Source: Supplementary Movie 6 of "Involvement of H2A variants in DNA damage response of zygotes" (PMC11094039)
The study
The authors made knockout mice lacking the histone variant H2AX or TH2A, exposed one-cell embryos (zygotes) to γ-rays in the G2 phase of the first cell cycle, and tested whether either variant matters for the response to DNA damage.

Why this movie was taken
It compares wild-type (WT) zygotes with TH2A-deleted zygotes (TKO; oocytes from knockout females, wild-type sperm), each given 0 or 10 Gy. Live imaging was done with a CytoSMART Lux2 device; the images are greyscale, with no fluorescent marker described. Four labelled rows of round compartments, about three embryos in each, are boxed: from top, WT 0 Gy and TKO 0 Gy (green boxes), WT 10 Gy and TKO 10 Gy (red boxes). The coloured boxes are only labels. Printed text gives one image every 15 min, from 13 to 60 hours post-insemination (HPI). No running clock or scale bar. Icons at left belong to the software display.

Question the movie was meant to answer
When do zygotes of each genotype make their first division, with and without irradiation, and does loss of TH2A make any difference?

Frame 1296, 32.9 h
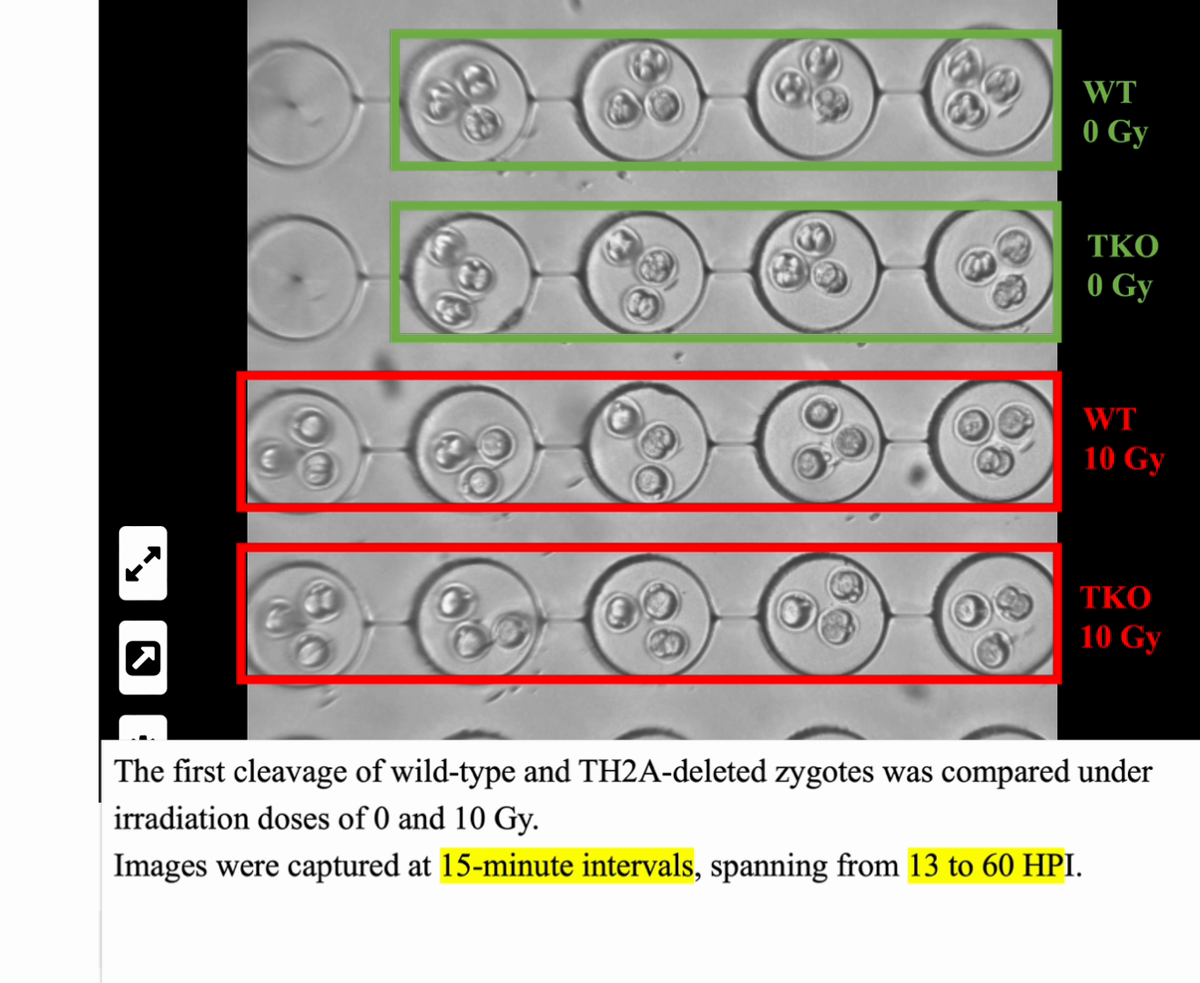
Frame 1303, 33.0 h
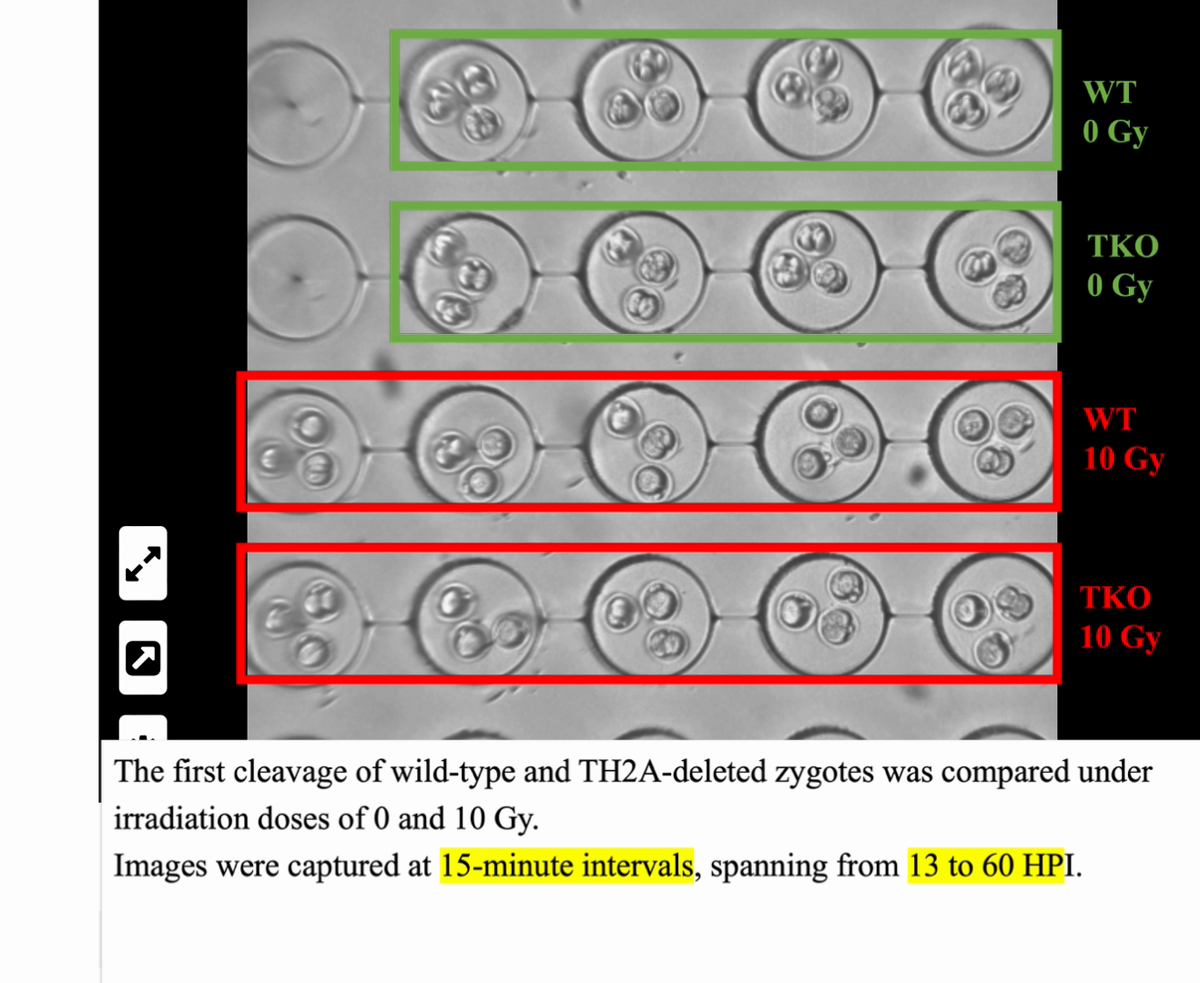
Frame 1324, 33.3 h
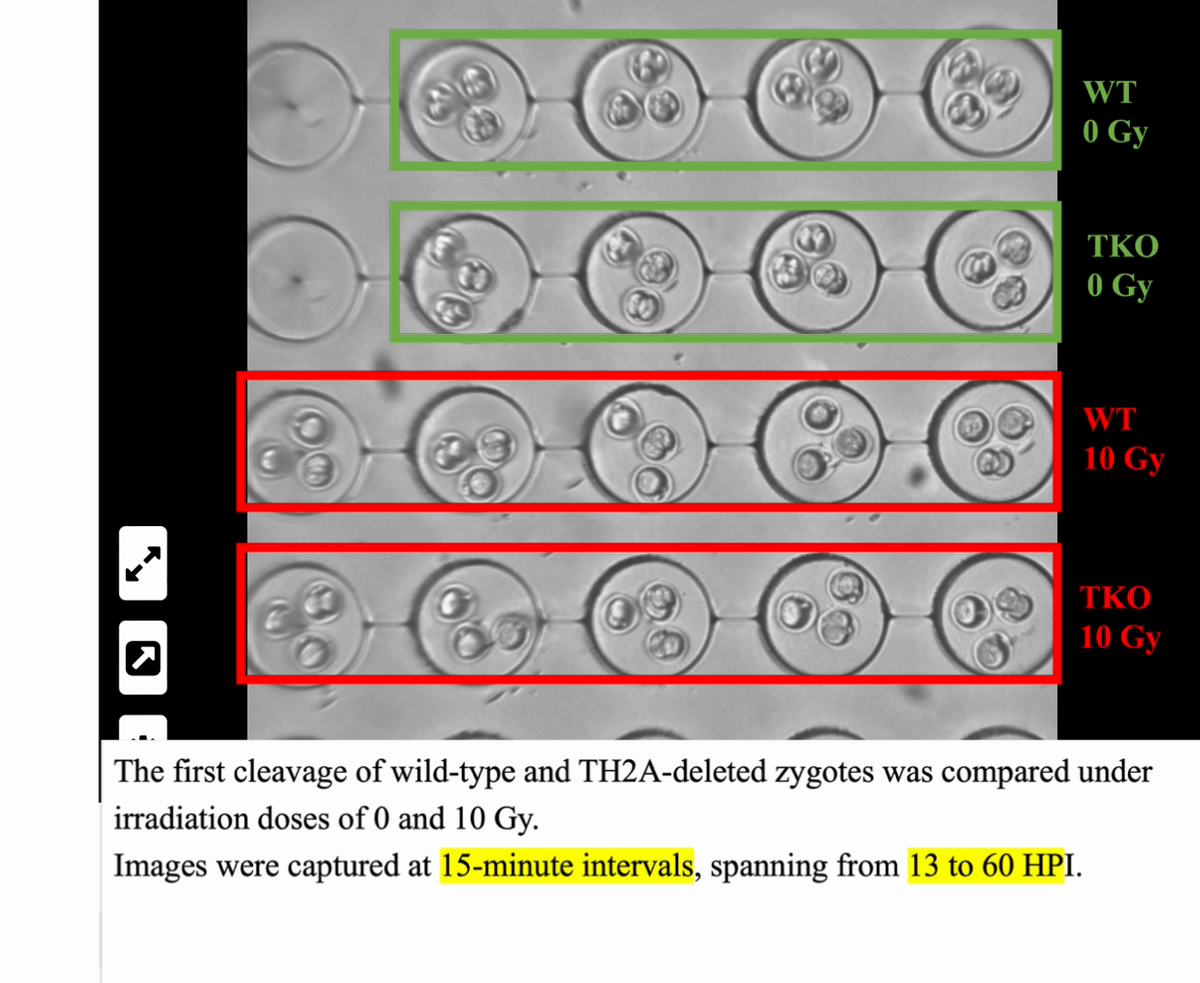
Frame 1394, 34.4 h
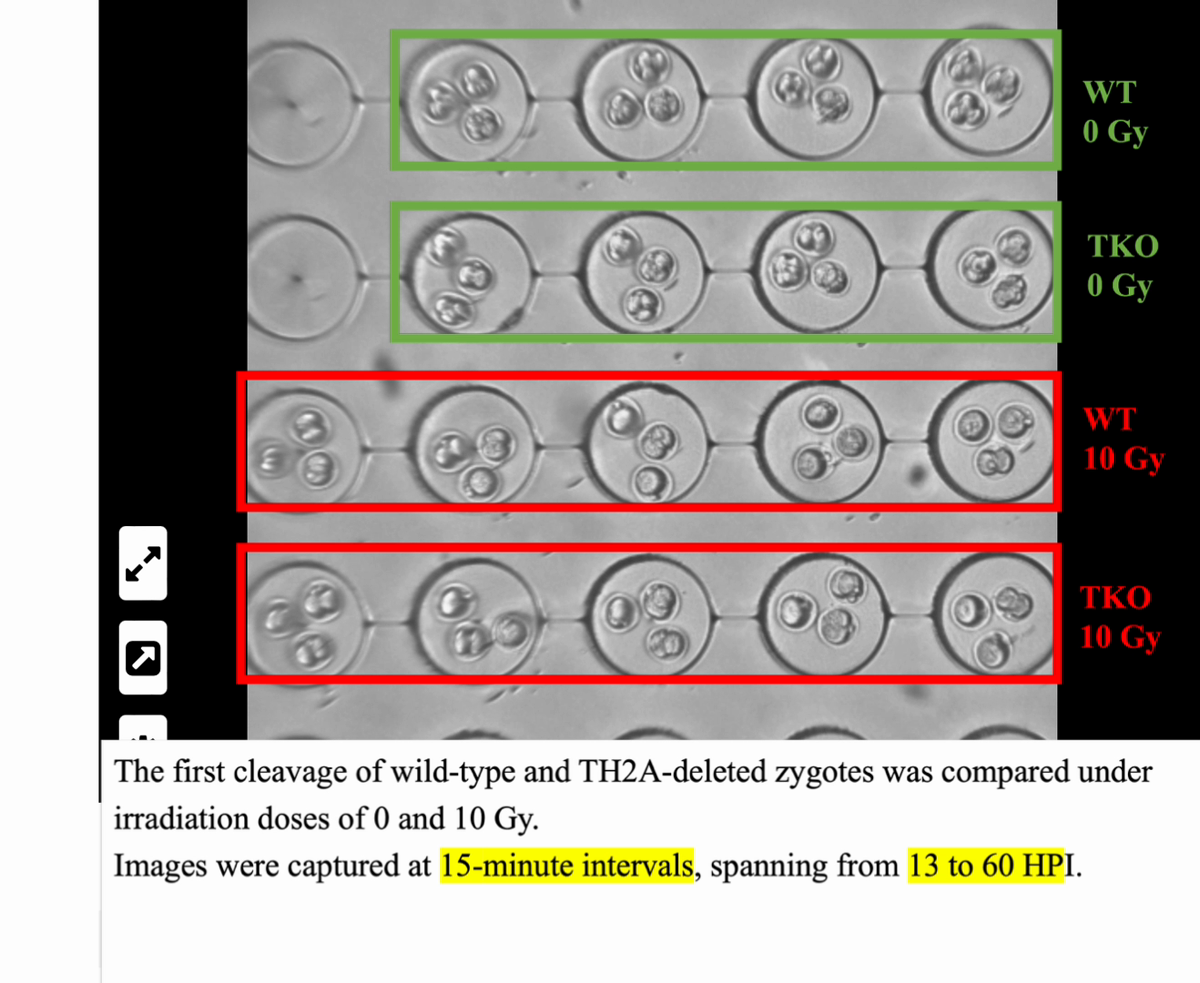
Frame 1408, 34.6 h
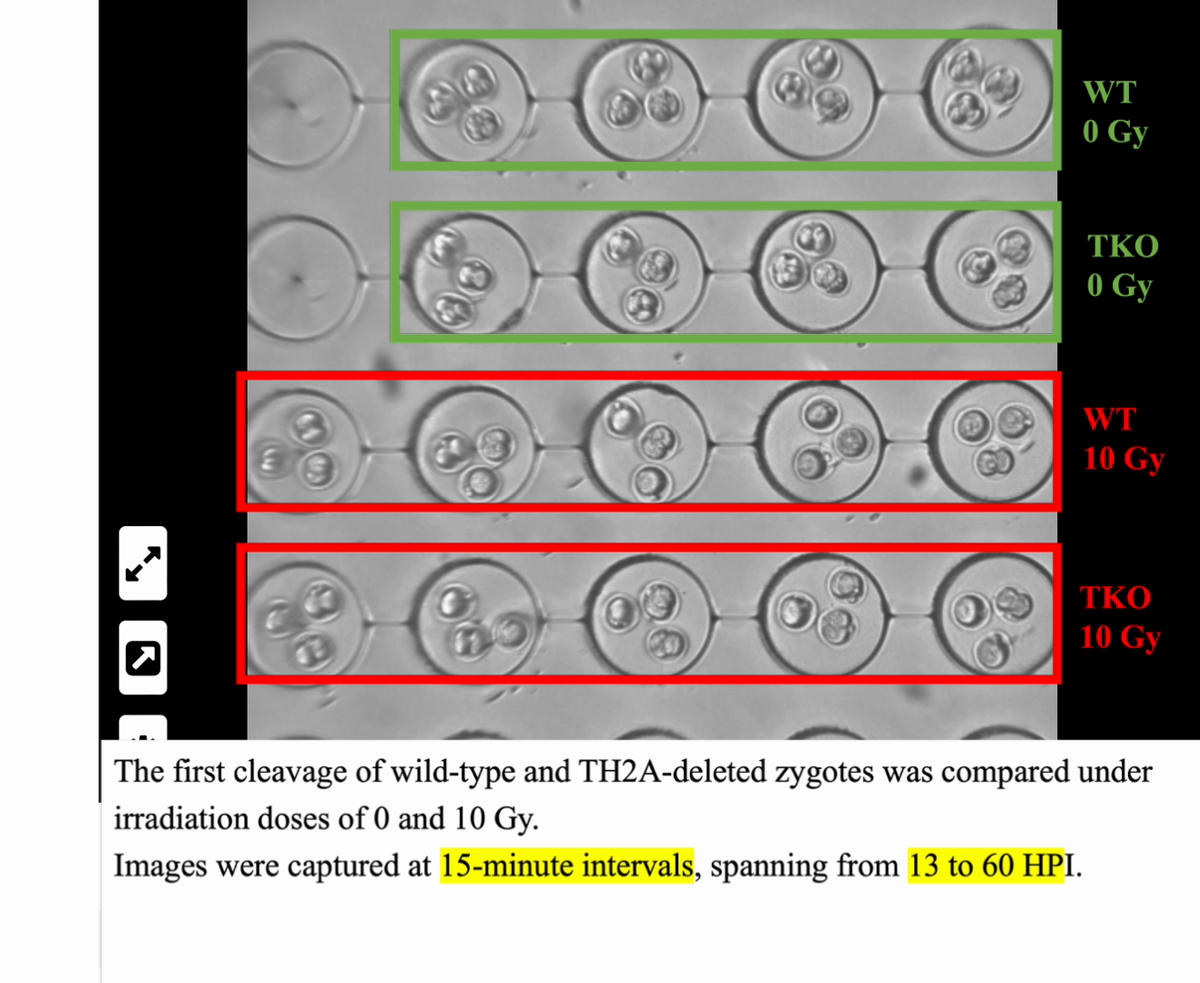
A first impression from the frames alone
Late-released embryos often run a shorter second cycle than controls, as if catching up with the developmental clock. Seen in frames, with some calls only probable: several late dividers gain further lobes about 10.5-17 h after first cleavage, whereas controls and the three early WT dividers need about 17-18 h or a little more. The shortest interval resembles the controls' third cycle (about 11 h), which runs over roughly the same clock time. Established knowledge: the long mouse two-cell stage coincides with major genome activation. Inference: if activation proceeded during the one-cell arrest, cycle length may follow developmental age rather than number of cleavages. Alternative: fragmentation or early asynchronous division of one daughter makes an embryo look subdivided too soon.

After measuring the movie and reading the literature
Embryos released late divide again sooner
In three films, 45 of 47 irradiated mouse embryos that first divided only at about 30-42 hours and whose next division could be timed made that next division sooner than a typical unirradiated embryo does, usually after about 14-15 rather than 18 hours; six others had not divided again when filming ended.

The cause cannot be tested here: these are bright-field films with no DNA or transcription label. What can be measured is timing.

After 10 Gy in G2, mouse zygotes cleave in two waves, at about 17-23 h and about 30-42 h after insemination (Fig. 1A and 3B). The reader noticed that second-wave embryos seem to divide again unusually soon. Of 47 whose next division could be timed, 45 did so faster than the control median of their own movie, and 40 faster than the fastest control. Six more had not re-divided when filming ended.

I timed first and next divisions in three 13-60 h movies by eye and by bursts of image change. Medians for unirradiated, early irradiated and late irradiated embryos were 18.2, 19.3 and 14.0 h (main movie, corrected for a playback spinner), 18.5, 19.0 and 14.25 h (movie 1), and 18.5, 20.0 and 15.5 h (movie 5). Fixed-rule scoring of the same traces gave the same order. Treating the six as very slow does not remove the difference. Many enlarged embryos then smooth out and divide again, which argues against simple fragmentation.

Some measurements go the other way. Movie 5 is weaker: one embryo took 25 h and two of four H2AX-deleted embryos were near normal. One unclear late embryo in the main movie, left out, took about 20 h. Timed to the last blastomere, late intervals are about 15 h.

The 'catching up' reading is only partly right. A clock fixing the second division would make later release mean a shorter cycle. Pooled late embryos do not show this: slope 0.92 (0.71-1.12), although movie 5 alone (0.55, -0.20 to 1.17) cannot exclude it.

Two explanations remain close. Preparation that normally prolongs the two-cell stage may finish during arrest; or the arrested zygote silently re-replicates, so its first visible cleavage ends cycle two. A 2002 title cited in PMC8998204 points to the second (not read), and late first cleavage coincides with the controls' second division. Late embryos show little or no mitosis-like shape change at 15-25 h, whereas embryos that cleaved or tried to then do, so failed cytokinesis is unlikely; replication without mitosis stays open.

The source text and Figs 1 and 3 do not report second-cycle timing; Fig. 2 was read by legend only. Searches of openly licensed papers found no such measurement. H2B imaging plus DNA content after late cleavage would decide.

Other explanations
(1) Hidden extra S phase (about 0.35): zygotes skip the first mitosis and re-replicate, so the first visible split ends cycle 2 and the next is cycle 3. FOR: late first splits (IQR 32.8-36.6 h) coincide with most controls' second division (about 31-36 h); length approaches the control third cycle (10.6-11.5 h); Jacquet et al. 2002 is titled as reporting that G2-arrested irradiated one-cell mouse embryos may re-enter S phase without cytokinesis (title only, in PMC8998204's reference list). AGAINST: length is still about 3 h above cycle 3. In the timed late embryos median activity at 15.5-25 h is 1.5-1.7 against about 7 at cleavage; 3 of 47 slightly exceed the 2.6 threshold (3.0, 2.9, 2.7); embryos that cleaved or tried to then gave 3.3-10.9. Nuclear features persist through arrest in main WT #11; in most others they cannot be resolved. This argues against mitosis with failed cleavage, not against replication without mitosis.
(2) More repair time in late embryos, residual damage slowing early ones (about 0.1). Does not explain late shorter than unirradiated.
(3) Fragmentation, one daughter dividing early, censoring, playback error (about 0.07). Playback corrected, censoring bounded; many of the 12 embryos enlarged in a check show several similar lobes, smoothing and a further division round, but without nuclear labels single embryos may be fragments.
(4) Graded catch-up with a clock (about 0.08). Pooled slope 0.92 argues against it; movie 5 alone does not.

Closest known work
Nearest opened paper besides the source: PMC8998204 (passages). Same: DNA-damaged mouse zygotes with delayed first cleavage. Differs: neocarzinostatin, stage counts at fixed times; no per-embryo second-cycle length in the passages read. What is left as new is the per-embryo interval after a late first cleavage.
PMC11094039 (source, opened): same embryos, first cleavage only.
Jacquet et al. 2002: title only, not available here; if it measured later cleavages it could already contain this.
PMC7608951 (abstract opening only): interphase-arrested Drosophila embryos activate zygotic genes; different species, no post-release cycle seen.
PMC3769350, PMC7505953, PMC5632912, PMC3576397 (abstract openings only): damage delays the first cleavage in mouse.
From memory, untested: mouse 'zygotic clock' and compaction in cleavage-blocked embryos. They make the explanation expected in kind.

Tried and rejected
Playback-speed error: found (spinner, 4%) and corrected. Censoring: worst case tested, effect stays. Asynchronous daughters: late last-peak timing 14.75-15.5 h, controls not re-timed. Reader bias: rule-based re-score agrees but uses the same traces. Failed first cleavage then re-splitting: seen in a few embryos (movie 1 WT #11 and #14, movie 5 WT #14), kept out of the table. Graded dependence on release time: not found pooled; movie 5 alone inconclusive. Genotype effect: not testable (H2AX-deleted n=4).

